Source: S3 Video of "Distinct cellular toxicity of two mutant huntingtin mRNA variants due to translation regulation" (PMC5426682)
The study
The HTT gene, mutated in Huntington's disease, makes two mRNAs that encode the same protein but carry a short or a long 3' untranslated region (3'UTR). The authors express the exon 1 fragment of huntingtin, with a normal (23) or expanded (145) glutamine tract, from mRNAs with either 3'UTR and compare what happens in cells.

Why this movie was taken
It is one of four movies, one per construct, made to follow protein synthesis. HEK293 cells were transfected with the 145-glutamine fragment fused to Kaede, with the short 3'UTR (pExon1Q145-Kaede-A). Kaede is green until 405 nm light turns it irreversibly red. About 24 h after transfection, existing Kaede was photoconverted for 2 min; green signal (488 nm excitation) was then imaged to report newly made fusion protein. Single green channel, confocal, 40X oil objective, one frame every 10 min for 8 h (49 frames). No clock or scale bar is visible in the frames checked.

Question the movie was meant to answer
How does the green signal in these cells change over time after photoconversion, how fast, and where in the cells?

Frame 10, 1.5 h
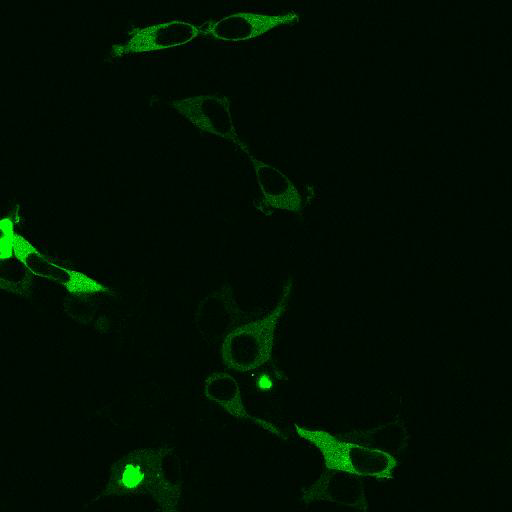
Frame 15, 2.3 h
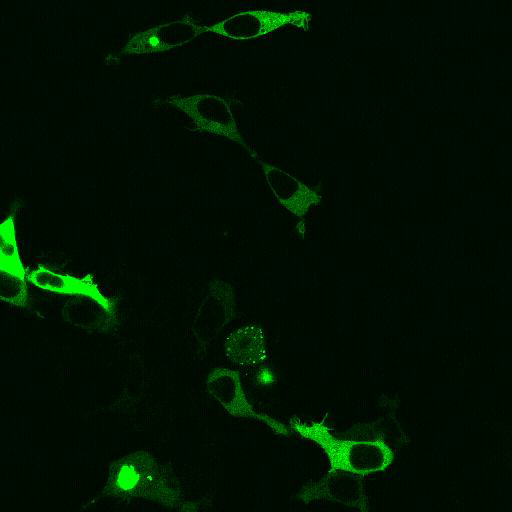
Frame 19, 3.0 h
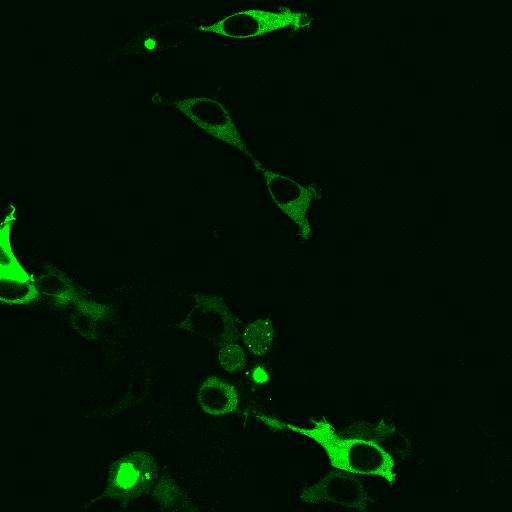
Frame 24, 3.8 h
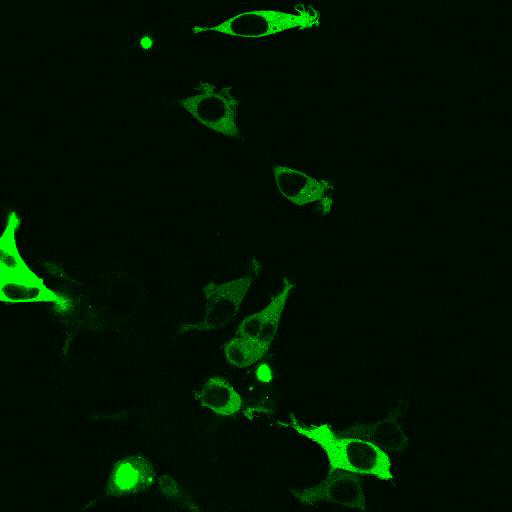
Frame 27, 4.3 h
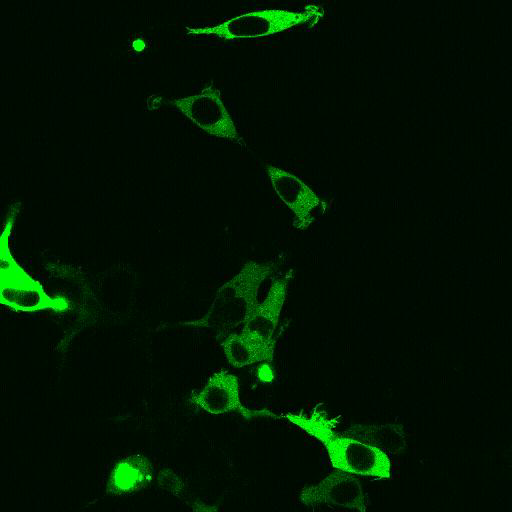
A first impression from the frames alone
Peripheral puncta appear as the cell enters mitosis and dissolve as the daughters return to interphase. Frames: the cell is diffuse with a clear nucleus at 2.0 h. At 2.2 h it is rounding with many bright puncta along its periphery, these persist to division at 2.8 h, both daughters inherit them, and they are gone by about 3.5 h without becoming inclusions. My notes record that dividing cells in companion movies lacked them. Inference: mitosis may reversibly favour small polyglutamine assemblies, by changed phosphorylation or volume, or fusion may collect on mitotic membranes or vesicles. Reversal without seeding a lasting inclusion would be unexpected for a fibrillar aggregate.

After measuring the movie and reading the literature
Mutant huntingtin dots during one cell division
In one dividing human cell (1 of 2 seen making the expanded huntingtin fragment), about a dozen bright dots appeared around the edge as it rounded up, stayed through division, and mostly faded from view in both daughters within about 20-40 minutes, with no visible clump later.

What could not be tested comes first. The movie is a single optical slice with no markers, there is one positive cell, and no second mitosis of this construct. The only other 145-glutamine division available (long 3'UTR, S4) has no dots, though it is about three times dimmer. Dissolution, glutamine dependence and mechanism are therefore untested.

In 1 of 4 complete mitoses, the cell in question, dots are really there. Green is smooth for two hours. At 2.2 h it enters the nuclear region, the cell rounds, and bright dots line the edge. The fixed-box count is zero in frames 1-12, 4 in frame 13, then 8, 13, 11, 10 and 14 in frames 14-18. Division falls between frames 17 and 18 and both daughters carry dots. Counts then fall to 6, 4, 3 and 2 by frame 22 as nuclei reappear, but remain at 2-4 through frame 25, where I judge the picks to be edges and overlap. The daughters respread and show no inclusion in the slice up to 8 h. A small correction is that two faint spots precede rounding by one frame.

In frames 15-17 the dots reach 2.2 times the cell median above local level, unsaturated, and 70-100% of spots in frames 14-17 lie in the rim. Two Q23 mitoses of similar brightness look smooth and have at most one spot above 1x per frame, while most planted 2.5x spots are recovered. Against this, frame 14 alone overlaps the control maxima, a weaker threshold does not separate a noisy Q23 frame, and my first detector failed to separate the cells at all. The Q23 cells also differ in 3'UTR.

The leading inference is transient clustering of the expanded protein, at about 40%. Binding to cortical vesicles is nearly as likely. A focal-plane change is less likely because interphase cytoplasm was clear for twelve frames and counts fall while the daughters are round. Debris is unlikely because dots ring the cell and fade in both daughters.

The paper's Fig 7 uses these movies only for synthesis rate. The nearest paper opened followed huntingtin exon 1 aggresomes through mitosis and detected no small non-centrosomal aggregates in late mitotic cells; reversible exon 1 assemblies are known. What remains new, within ten searches, is one cell with dots arising at mitotic entry and fading after exit. Z-stacks with membrane markers in many Q23 and Q145 mitoses at matched expression would decide.

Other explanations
1. Fusion on endosomes, lysosomes or other vesicles near the cortex in mitosis (about 35%). For: 70-100% of spots at the rim, small and uniform; membrane binding of exon 1's amino terminus is published (abstracts). Against: not seen in 2 Q23 mitoses with the same terminus; no spots in frames 1-12. Not excluded.
2. Existing dots moving into the imaged plane as the cell rounds and out again later (about 13%). For: single slice; cell shape changes at both times. Against: none in 12 interphase frames; two cytoplasmic spots in frame 13 before rounding; fewer spots in frame 19 while daughters are still round.
3. Debris from the adjacent bright body stuck to the cell (about 8%). For: a similar particle lies beside the body and in frame 14 the spots line that side. Against: spots then ring the cell and fade in both daughters while free particles persist.
4. Noise, compression, saturation or cortical folds (about 4%). For: frame 14 alone overlaps control contrast, and the weak threshold does not separate noisy Q23 frames. Against: frames 15-18 reach 1.5-2.2x, unclipped, unlike the control images.
A dying cell is rejected: it divides and both daughters respread.

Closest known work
Nearest, PMC1750924 (opened in passages): polyglutamine-expanded huntingtin exon 1 fragment in dividing HEK293 and O23 cells, live at 10-min intervals. Same: cell type, fragment, mitosis. Different: aggresomes already present pass to one daughter; small aggregates away from the centrosome were not detected in late-phase mitotic cells. Left as new: one cell in which dots first appear at mitotic entry, reach both daughters and fade.
PMC5971205 (opened in passages): exon 1 forms reversible liquid-like assemblies. Different: reversal shown by hexanediol in yeast; no mitotic passage returned by keyword.
PMC12143881 (opened in passages): ER-luciferase aggregates cleared by telophase and early G1. Different: another protein, aggregates present before mitosis.
PMC10825056 (not opened; abstract): a fluorescent tag promotes exon 1 phase separation, so Kaede may contribute.
PMC9106583 (not opened; abstract): mitotic phosphorylation increases phase separation of Ki-67.

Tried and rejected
A first spot count with loose masks and a local ratio failed to separate this cell from noisy Q23 cells; replaced by tighter masks, cell-median contrast and planted-spot recovery. The fixed-box absolute count was run on this cell only, not on the other mitoses. Other rounded cells in the main movie were checked by eye for mitosis; none clearly loses its nucleus. Small round objects in S1 are not clear mitoses and have 0-1 strong spots. A close-up of the upper inclusion-forming cell was cropped wrongly and is not used.

